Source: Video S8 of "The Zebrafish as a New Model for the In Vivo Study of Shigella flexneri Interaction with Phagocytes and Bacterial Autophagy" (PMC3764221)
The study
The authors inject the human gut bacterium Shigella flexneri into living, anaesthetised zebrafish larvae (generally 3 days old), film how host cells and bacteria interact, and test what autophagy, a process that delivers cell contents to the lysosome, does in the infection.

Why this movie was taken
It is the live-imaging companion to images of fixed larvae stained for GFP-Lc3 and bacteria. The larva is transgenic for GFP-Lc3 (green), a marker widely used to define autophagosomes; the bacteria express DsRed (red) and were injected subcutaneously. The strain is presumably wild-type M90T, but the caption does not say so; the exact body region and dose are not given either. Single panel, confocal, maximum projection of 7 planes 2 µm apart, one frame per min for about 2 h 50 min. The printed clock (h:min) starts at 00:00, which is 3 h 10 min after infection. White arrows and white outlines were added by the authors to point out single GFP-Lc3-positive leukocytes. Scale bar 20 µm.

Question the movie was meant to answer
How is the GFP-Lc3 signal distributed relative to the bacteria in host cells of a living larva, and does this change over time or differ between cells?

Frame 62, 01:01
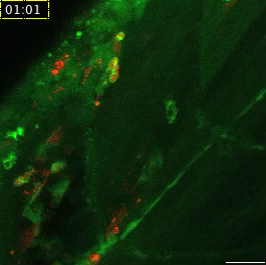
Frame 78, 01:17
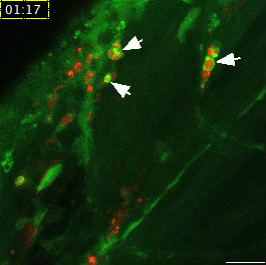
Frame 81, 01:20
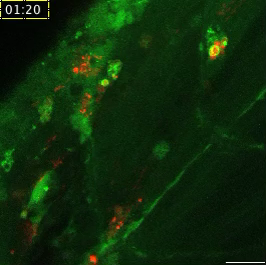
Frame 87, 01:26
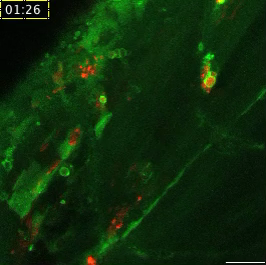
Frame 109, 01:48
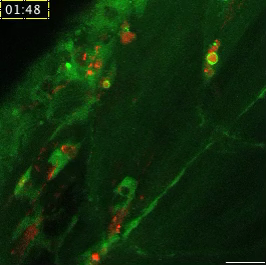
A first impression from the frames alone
A punctate bacterial cluster is replaced by a smooth DsRed haze in about the same place after leukocytes crowd in. From 00:00 to 00:53 this cluster shows sharp, bright DsRed puncta. At 00:57–01:01 the puncta shift and dim as Lc3-positive leukocytes gather. From about 01:07, and in many later frames (01:12, 01:20, 01:36, 01:57, 02:24), a smooth DsRed patch lies at nearly the same place. The notes record only dispersal. One inference is bacterial lysis, or death of the host cell, with DsRed spreading into a host cell or the tissue, which would be a rare view of bacteria being destroyed with little Lc3 on them. Out-of-focus bacteria or dispersed single bacteria would look similar.

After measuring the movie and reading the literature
Bacterial clump leaves; the haze was already there
In this one clump, bright spots of bacteria did not dissolve into a red haze: the haze was there beside them from the first frames, and the spots moved away from it and then faded from view.

In this movie of a Shigella-infected zebrafish larva, one bright group of DsRed bacteria sits deep beside the skin for nearly an hour and is then gone, leaving a dim red patch at nearly the same place. The first reader suggested that the group turned into the patch through lysis or host-cell death. This concerns one clump in one larva. Separate planes, a cell marker and a death dye would be needed to test cause, and none is available.

The disappearance is real: the puncta hold steady until about frame 58 and have left by frame 60-61. The replacement is not. The patch is visible in the first frames and plain in frames 15-35. Median images over five successive windows show the same dim wedge in the same place, with a ring of puncta first partly on it, then detached from it in frames 53-58, then absent. The brightest punctum moves about 29 pixels, roughly 15 µm, by frame 62, bright until frame 58 and fading afterwards, while landmarks move 1-2 pixels.

If all the lost signal had spread into the patch, it should have brightened by 37 grey levels, or 11 in a larger box. It changed by less than one in each. One thing goes the other way: the patch rises from 24 to 33 over frames 56-62, then dips to 15 at frame 64 before returning, so a small, brief release is not excluded. The same measure does detect change: the patch doubles from about frame 120 to the end and becomes streaky, an hour later. Growth or arrival of bacteria is the simplest guess. Two other red clusters keep their sharp detail across the event, which argues against a field-wide focus loss.

The event is best read as two neighbours, one of which moved away. The ring shape and the overlapping GFP-positive cells suggest that a mobile cell held or moved the bacteria, but engulfment is not resolved and the puncta are lost after frame 63. Whether the patch is soluble DsRed or blurred bacteria is also open.

The paper does not mention this clump, and Figs 3-6, S3 and S4 do not show it. It does report bacteria becoming diffuse within phagocytes and fibres filled with bacteria. Sampled frames of four other movies showed no clump-to-haze conversion, a weak negative. The nearest literature, including conidial shuttling, leaves nothing here that is new. The proposed conversion is not real, and the score is low.

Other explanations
1. Lysis or host-cell death turns the clump into the haze (about 3%). For: puncta vanish, haze remains, brief rise 24 to 33 at frames 56-62. Against: haze came first; no lasting rise (-0.8 against +37 expected); ring detaches first. 
2. Puncta leave the imaged depth (about 25%, as the final step only). For: projection, quick dimming at 62-64. Against as sole cause: lateral movement while still bright. 
3. Puncta killed elsewhere after uptake (about 15%, as later fate). For: the paper reports engulfed bacteria becoming diffuse. Against: no track after frame 63. 
4. Drift, focus or gain artefact (under 5%). For: muscle background creeps up late, near-saturated landmark. Against: landmarks within about 1-2 px over the event, and the neighbouring haze keeps its place and shape. 
5. Haze is out-of-focus bacteria rather than soluble DsRed (about 60%). For: streaky texture late. Against: smooth in most earlier frames. Not testable without planes.

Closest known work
Nearest, opened: PMC3764221 (source). Same: Shigella in living larvae, punctate bacteria turning diffuse in phagocytes (Fig. 3A-C, S3A) and bacteria-filled non-immune cells (Fig. 3E). Differs: those are conversions inside a cell; here no conversion is found. Left as new: nothing beyond one clump moving. 
PMC6746390 (opened, passages): neutrophils hand fungal conidia to macrophages in zebrafish; differs in using fungi, marked cells and tracked transfer. 
PMC5196024, PMC10184671 (opened, passages): Shigella and leukocytes in zebrafish; no equivalent relocation in the passages read. 
PMC6688089, PMC8078660 (abstracts in search only, not opened): Lc3 on Salmonella and S. aureus in zebrafish phagocytes.

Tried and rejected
Total red in the neighbourhood as a conservation test: unusable; incoming infected leukocytes swing it by more than the lost signal, and an author arrow enters at frames 39-40. Texture index of the haze box: 0.15-0.26, cannot tell smooth from fine-grained. Haze box in frames 1-14: contaminated by the lower punctum. Linking after frame 63: no reliable punctum. Two other red clusters as comparisons: sharp pixels persist at the same time near the upper tissue edge (164 at frame 53, 170 at 63) and the myoseptum (31 and 31), so there is no field-wide loss of focus; the upper box also holds passing leukocytes and arrows, so it is a rough control.

